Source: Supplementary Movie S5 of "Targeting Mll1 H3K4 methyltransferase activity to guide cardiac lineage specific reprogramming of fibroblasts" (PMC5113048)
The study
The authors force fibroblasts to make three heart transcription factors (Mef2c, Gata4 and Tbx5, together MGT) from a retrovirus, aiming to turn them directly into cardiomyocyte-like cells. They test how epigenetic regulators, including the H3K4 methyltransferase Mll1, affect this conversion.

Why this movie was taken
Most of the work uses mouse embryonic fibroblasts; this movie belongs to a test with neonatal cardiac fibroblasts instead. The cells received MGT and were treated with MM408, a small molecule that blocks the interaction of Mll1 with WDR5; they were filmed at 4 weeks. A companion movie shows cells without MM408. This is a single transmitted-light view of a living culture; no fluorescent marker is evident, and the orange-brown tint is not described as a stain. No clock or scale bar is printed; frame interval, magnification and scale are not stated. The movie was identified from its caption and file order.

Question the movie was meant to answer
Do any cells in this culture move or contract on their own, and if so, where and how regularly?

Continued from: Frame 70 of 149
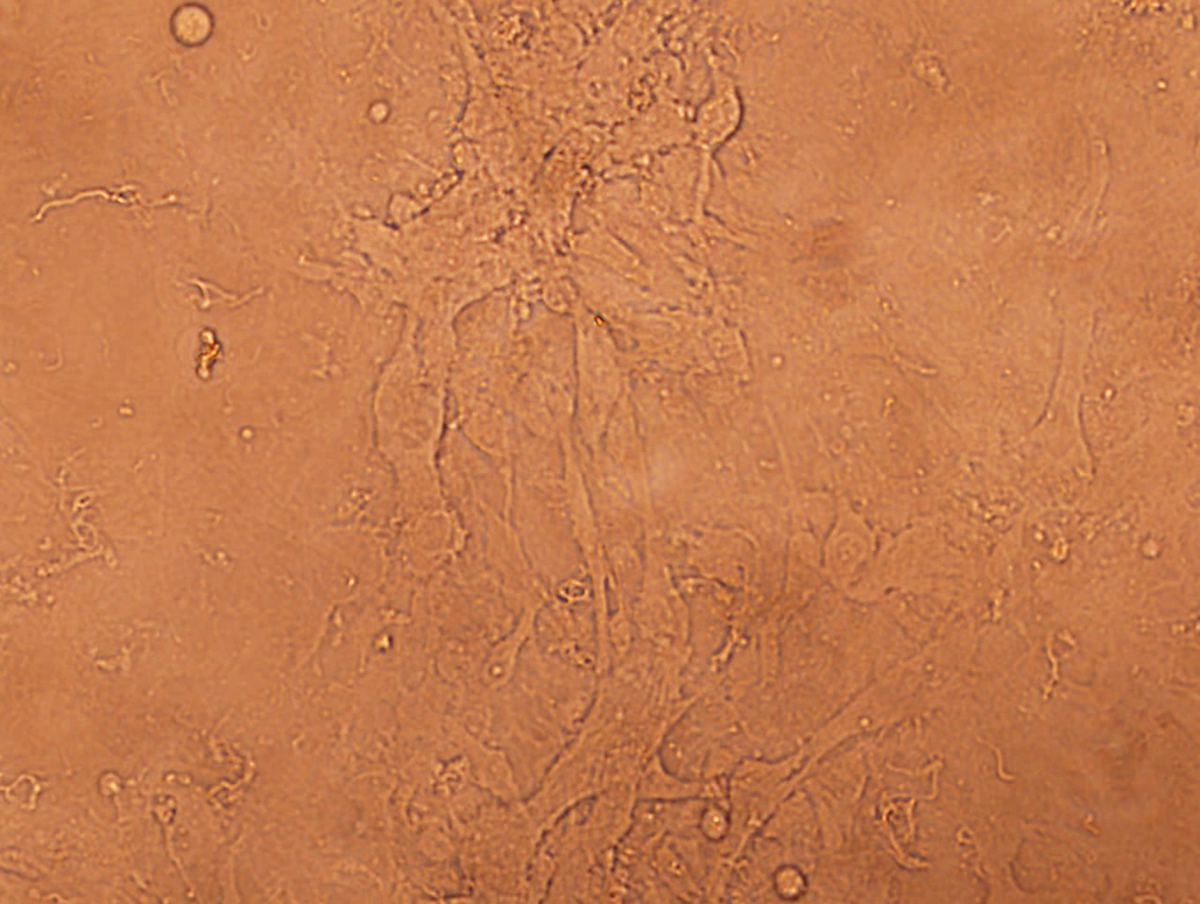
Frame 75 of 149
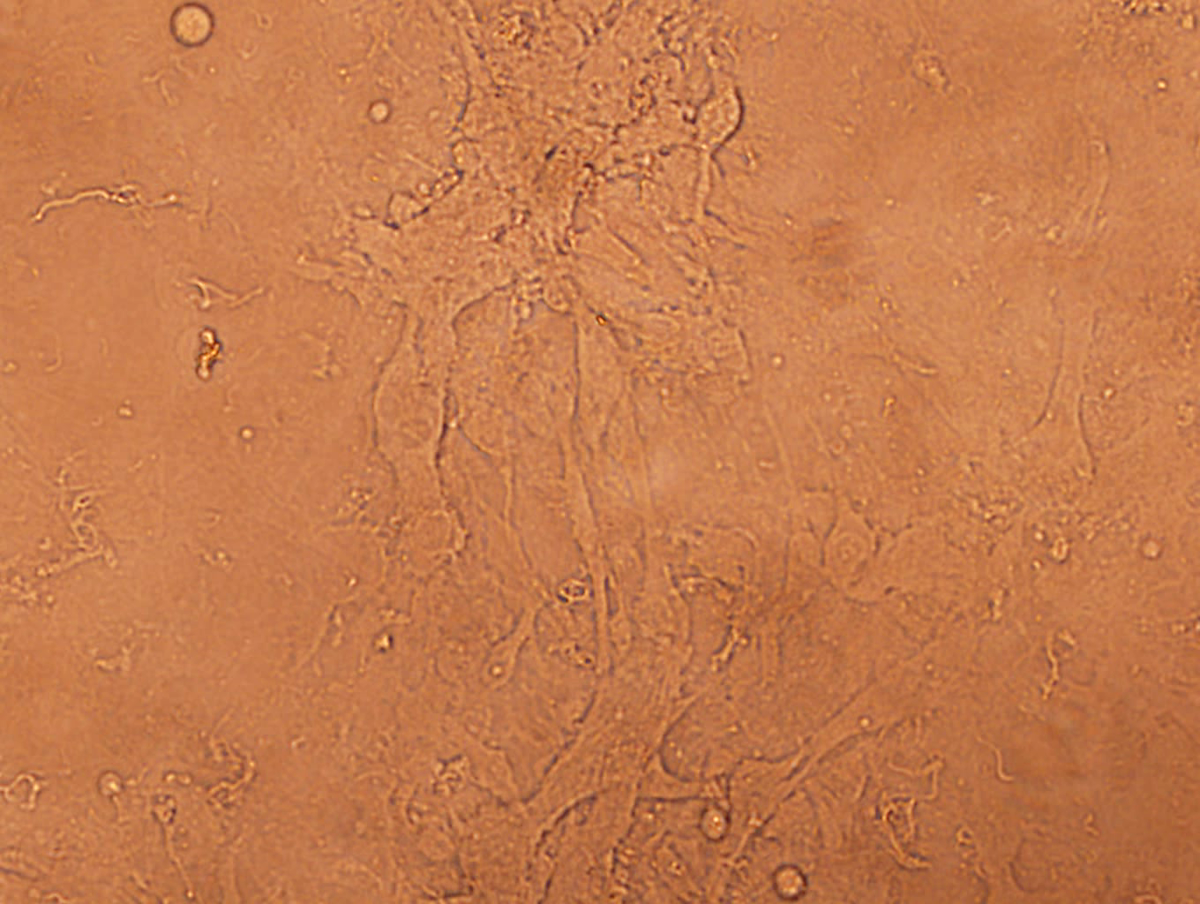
The cluster contracts at about frames 71 and 75 and the base cell at 72 and 75, so the two are one frame apart and then together. The second junction follows its own time, with its peak near frame 74. A fixed conduction delay from cluster to base cell would keep the same gap at every beat. The changing gap instead suggests two pacemakers at slightly different speeds, sliding past each other.

The movement within a beat is local. The cluster's parts come together over a distance of a few nuclei and are still by the next frame or two, and cells further away barely respond. This is how a few contracting cells behave when attached to soft but non-beating neighbours that soak up the pull.

The flat cell's nucleus and the oblique process stay in place, and the out-of-focus body continues across the sparse area without moving what lies under it.

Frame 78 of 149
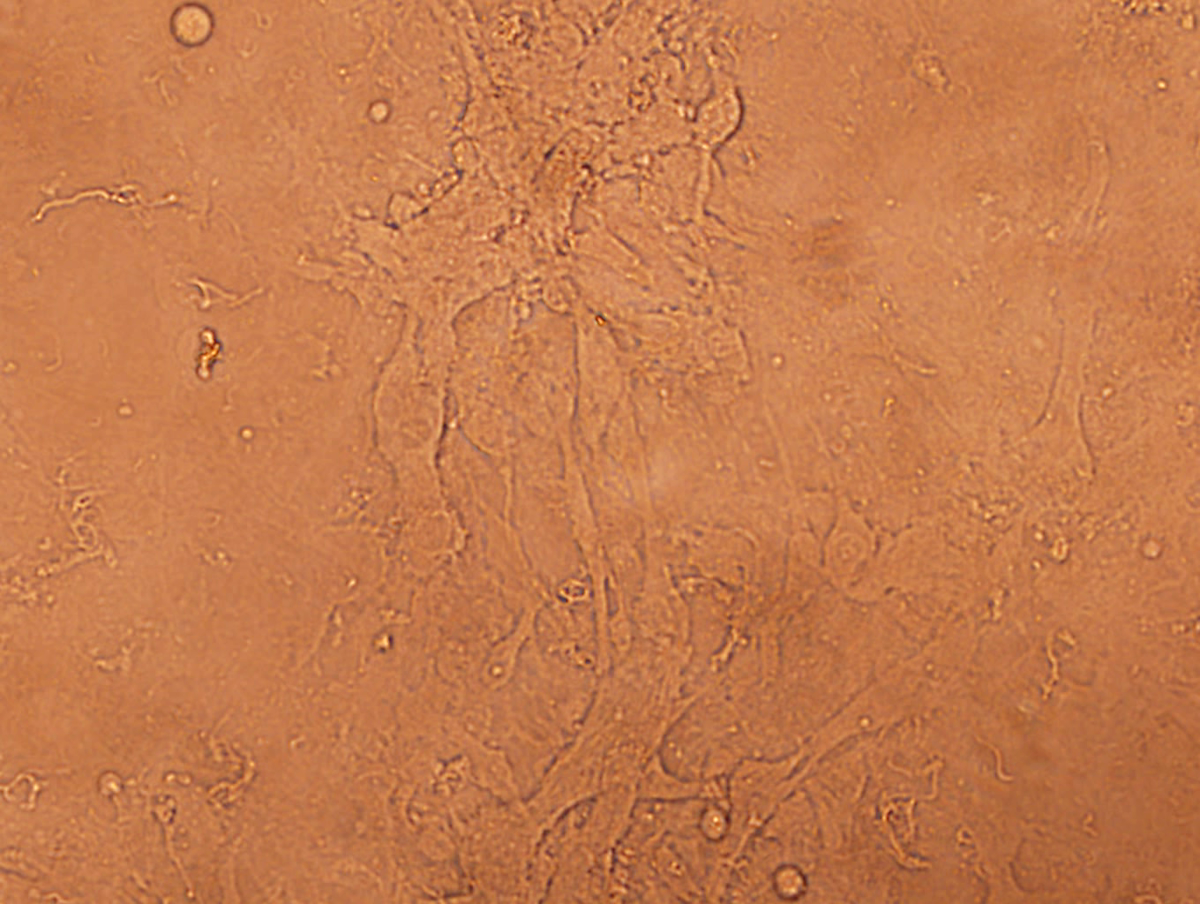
The active cells pass through relaxation and start again. After the shared beat at frame 75 the cluster and the base cell have both let go by frame 76. The base cell then shortens again near frame 78 while the cluster stays at rest, so the shared beat did not lock them together. The small area flanking the second junction twitches near frame 77, and near frame 78 the long cell beyond the junction makes another of its slow shifts.

Relaxation that is complete in about one frame means the calcium is being removed quickly, probably by pumping back into the sarcoplasmic reticulum, which partly converted cells often do poorly. This is inference from movement, because calcium is not imaged here.

The out-of-focus body keeps its size and contrast as it moves on past the oblique process; the process and the flat cell's nucleus do not beat.

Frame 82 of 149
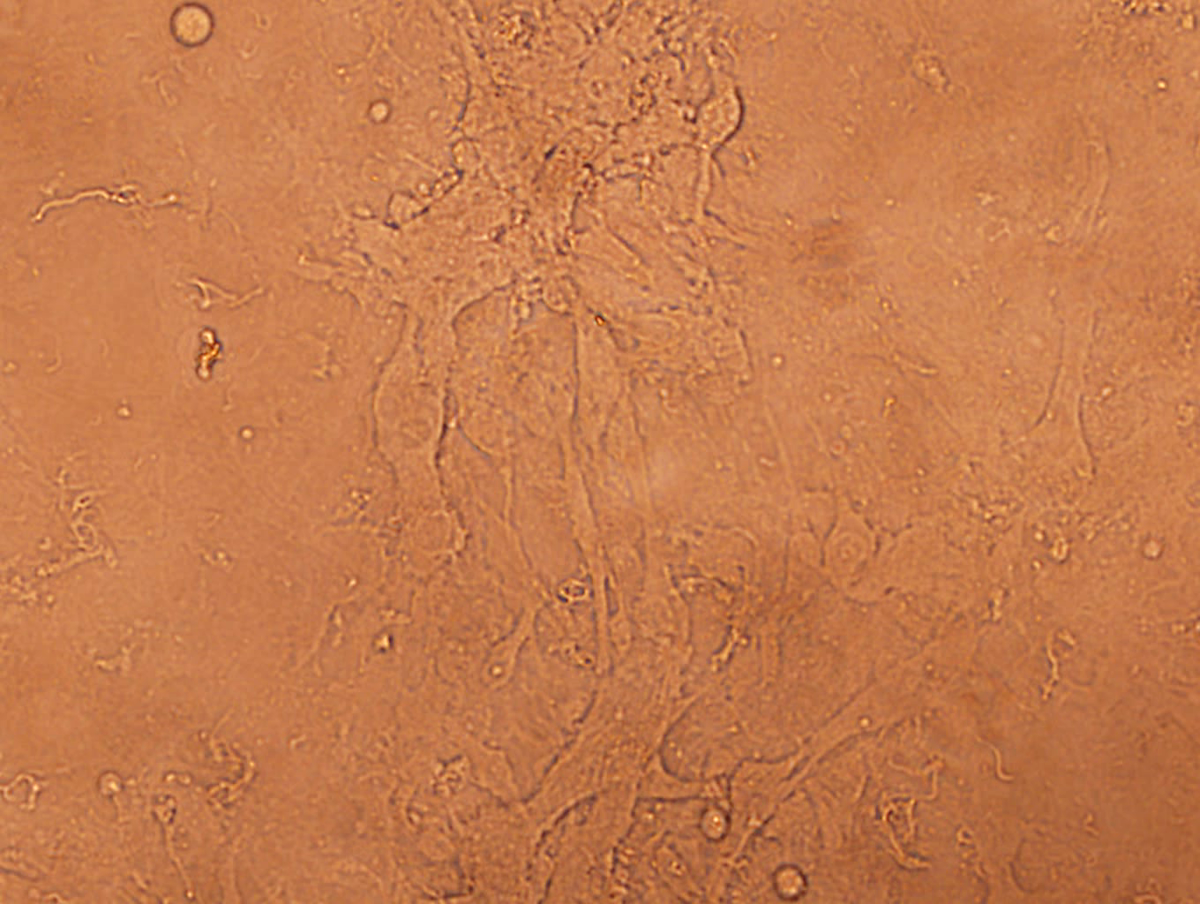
Beats continue at different places in turn: the cluster contracts near frame 79, the area flanking the second junction near 80 and 82, and the junction itself near 81. The base cell relaxes after frame 78 and does not contract again by frame 82, one of its longer rests. Its timing is therefore regular only in a loose sense, with intervals that wander from two to about five frames.

Irregular intervals suit young or newly converted cells. When firing depends on small, unstable pacemaker currents or on chance calcium leaks, the time to reach threshold varies from beat to beat; a mature sinoatrial tissue steadies it by coupling many cells. That is a probable explanation, not one the movie can test.

The flat cell's nucleus and the oblique process stay in place. The out-of-focus body carries on towards the far end of the process at the same pace, still without pulling on anything.

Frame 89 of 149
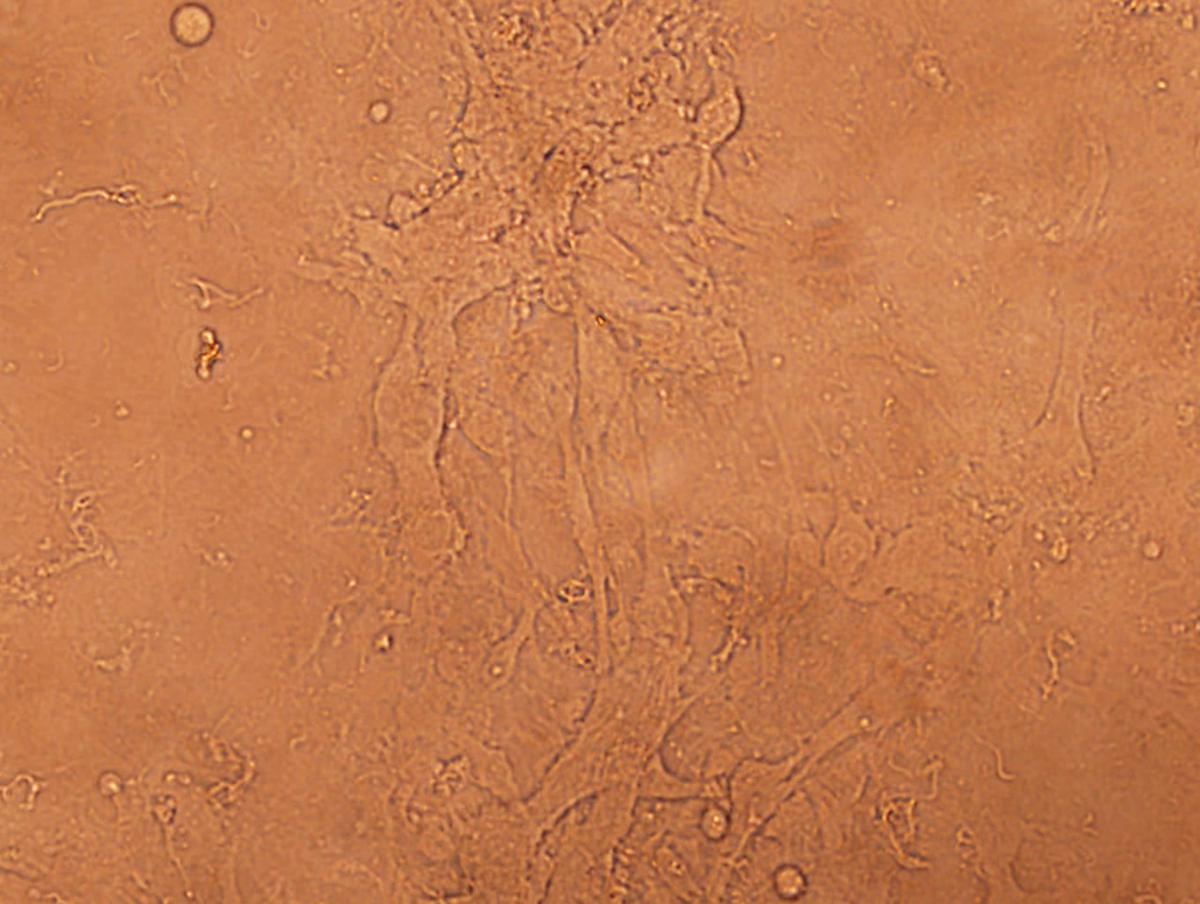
The base cell and the second junction contract in the same frames three times here, near 83, 85 and 89, although they lie at opposite ends of the central spindle. This could look like a signal or pull passing along the spindle. The rest of the record up to now argues against that: before frame 83 the two usually beat in different frames, and the middle of the spindle does not jerk with the base cell. Two rhythms of nearly equal speed will drift into step for a few beats by chance.

The cluster keeps its own time, with a beat near frame 87, even though it touches the base cell. The area flanking the junction twitches near 85 and 87.

The floating body now overlaps the far end of the oblique process, which does not bend or beat. The flat cell's nucleus is also still, so the silent cells remain silent while their neighbours contract.

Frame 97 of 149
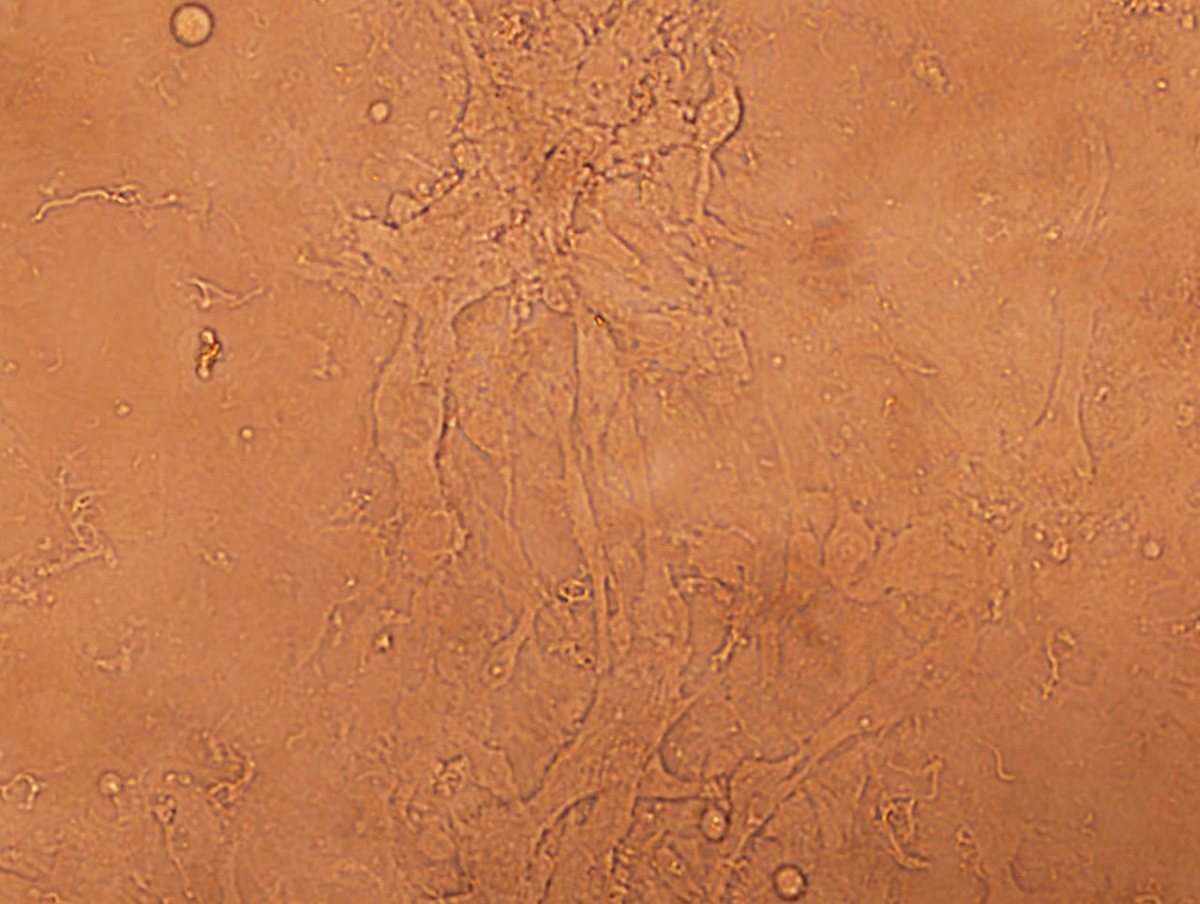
The sites fall out of step again. The base cell contracts near frames 91 and 96 and the second junction near 91 and 94, so only the first beat is shared; the cluster contracts near 90, 92 and 97. The slow shift beyond the junction returns near frame 93. Losing step within two beats supports independent pacemakers and makes a lasting electrical link between the two ends of the strand unlikely.

The cells' own beating does not disturb the floating body. It leaves the far end of the oblique process and crosses below the flat cell towards the refractile threads at the strand's edge, at about a quarter of a nucleus's width per frame, in a straight line. Steady one-way travel fits a loose cell or fragment carried by slow flow; a beat would go out and come back. The flat cell and the process keep their shape as it passes.

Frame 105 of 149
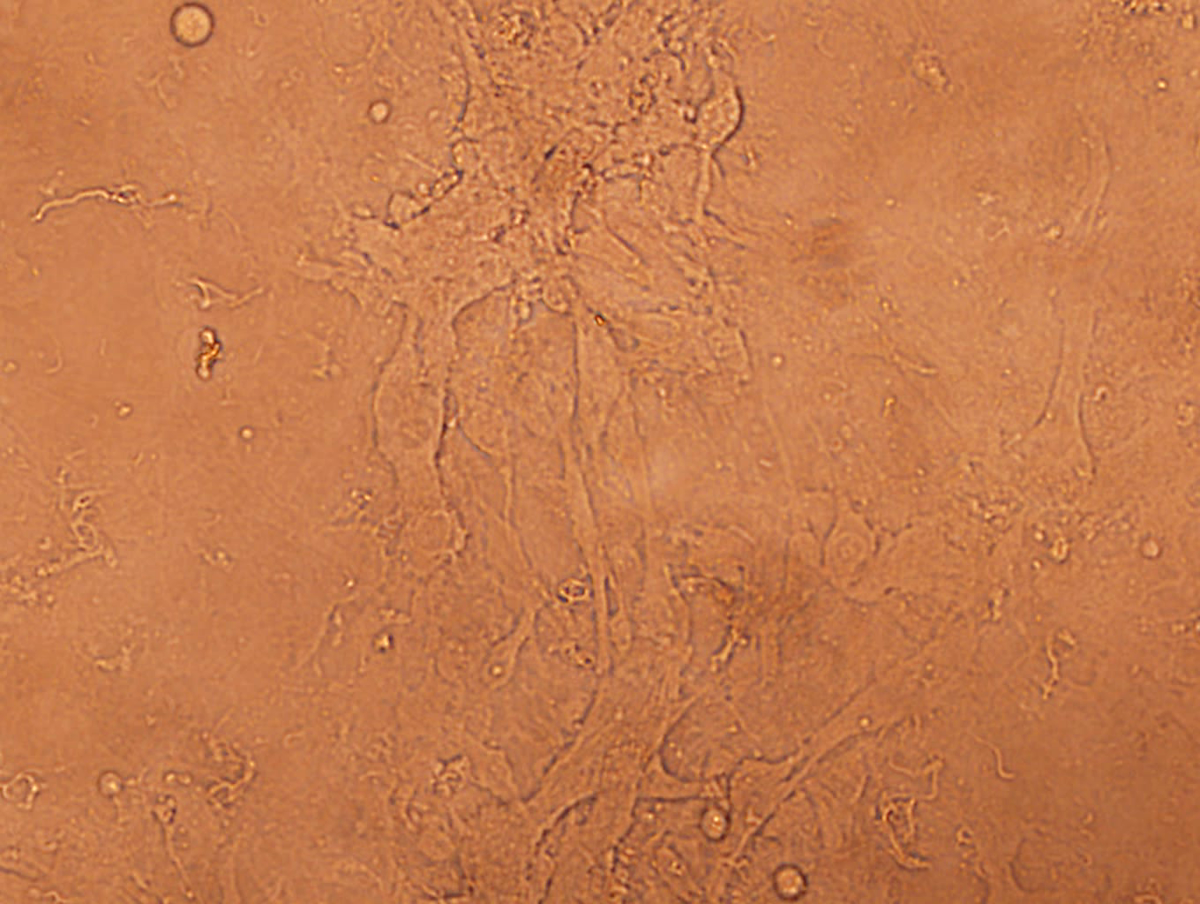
Each active site contracts two or three times. Cluster and base cell beat together near frames 99 and 103, the second junction near 98, 101 and 104, and the area flanking it near 99 and 102. At frame 103 the cluster's parts draw visibly towards one another and at 104 they have sprung back. The elastic return probably comes from stretched neighbours and from the contracting cells' own cytoskeleton, once calcium falls and cross-bridges let go.

The slow movement beyond the junction comes round again near frame 103, about ten frames after the last. It has kept a long but uneven period, so one slow beater is probably responsible.

The floating body has reached the refractile threads at the strand's edge. The threads are pulled slightly by the contracting junction nearby, but the body's own passage does not drag them, and the flat cell's nucleus stays in place.

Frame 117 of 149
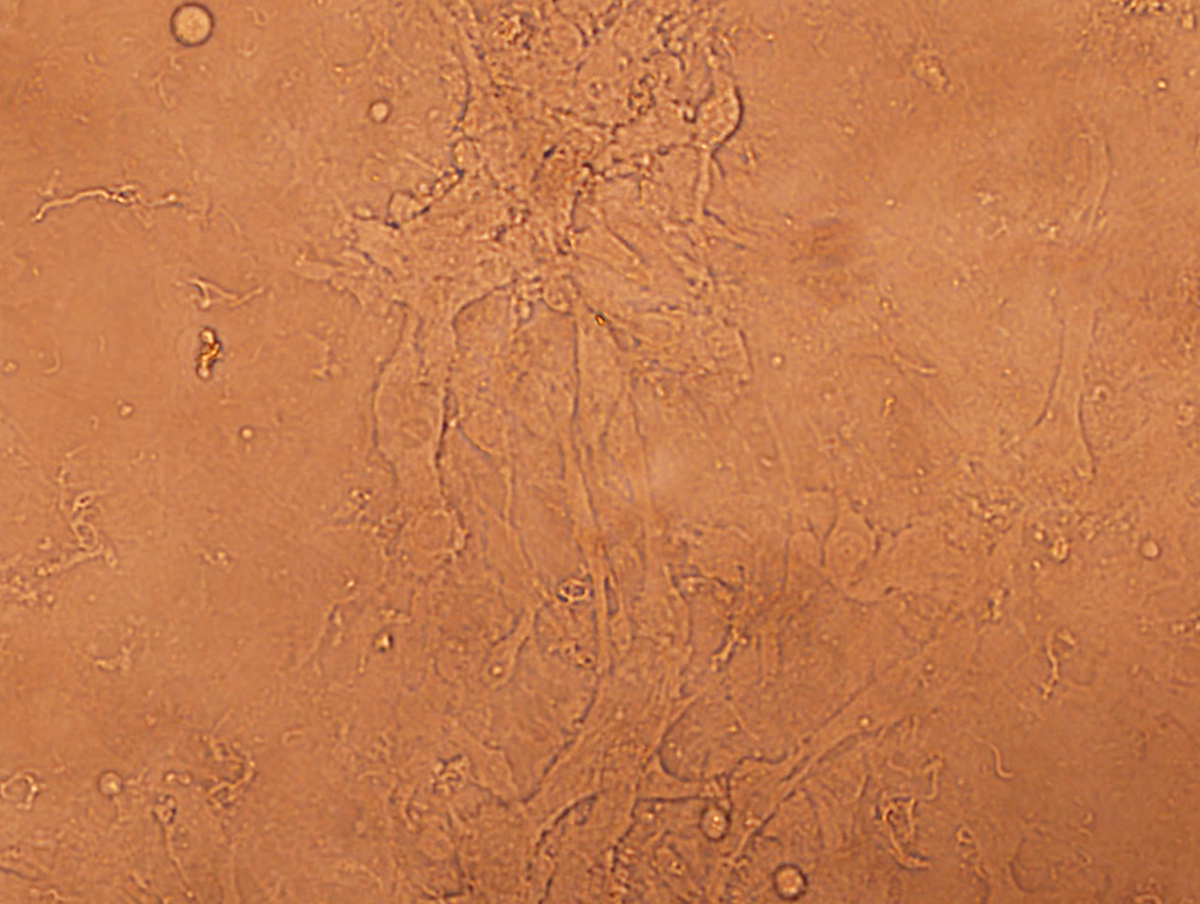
The central spindle is being tugged from both ends by cells that beat on different schedules. Its upper end swings sideways each time the base cell contracts, near frames 107, 111, 114 and 117. Its middle and lower part instead move with the upper side of the second junction, which contracts near 109 and 116. A spindle that contracted as a unit would draw both ends in during the same frame. It does not, so it is probably a passive link, perhaps a fibroblast or a partly converted cell without working sarcomeres.

The cluster contracts near frames 110, 112, 115 and 117, and the slow movement beyond the junction returns near 115.

The floating body clears the refractile threads and reaches the spindle, darkening it smoothly over several frames. That slow change is easily told from the beats, which come and go within one or two frames.

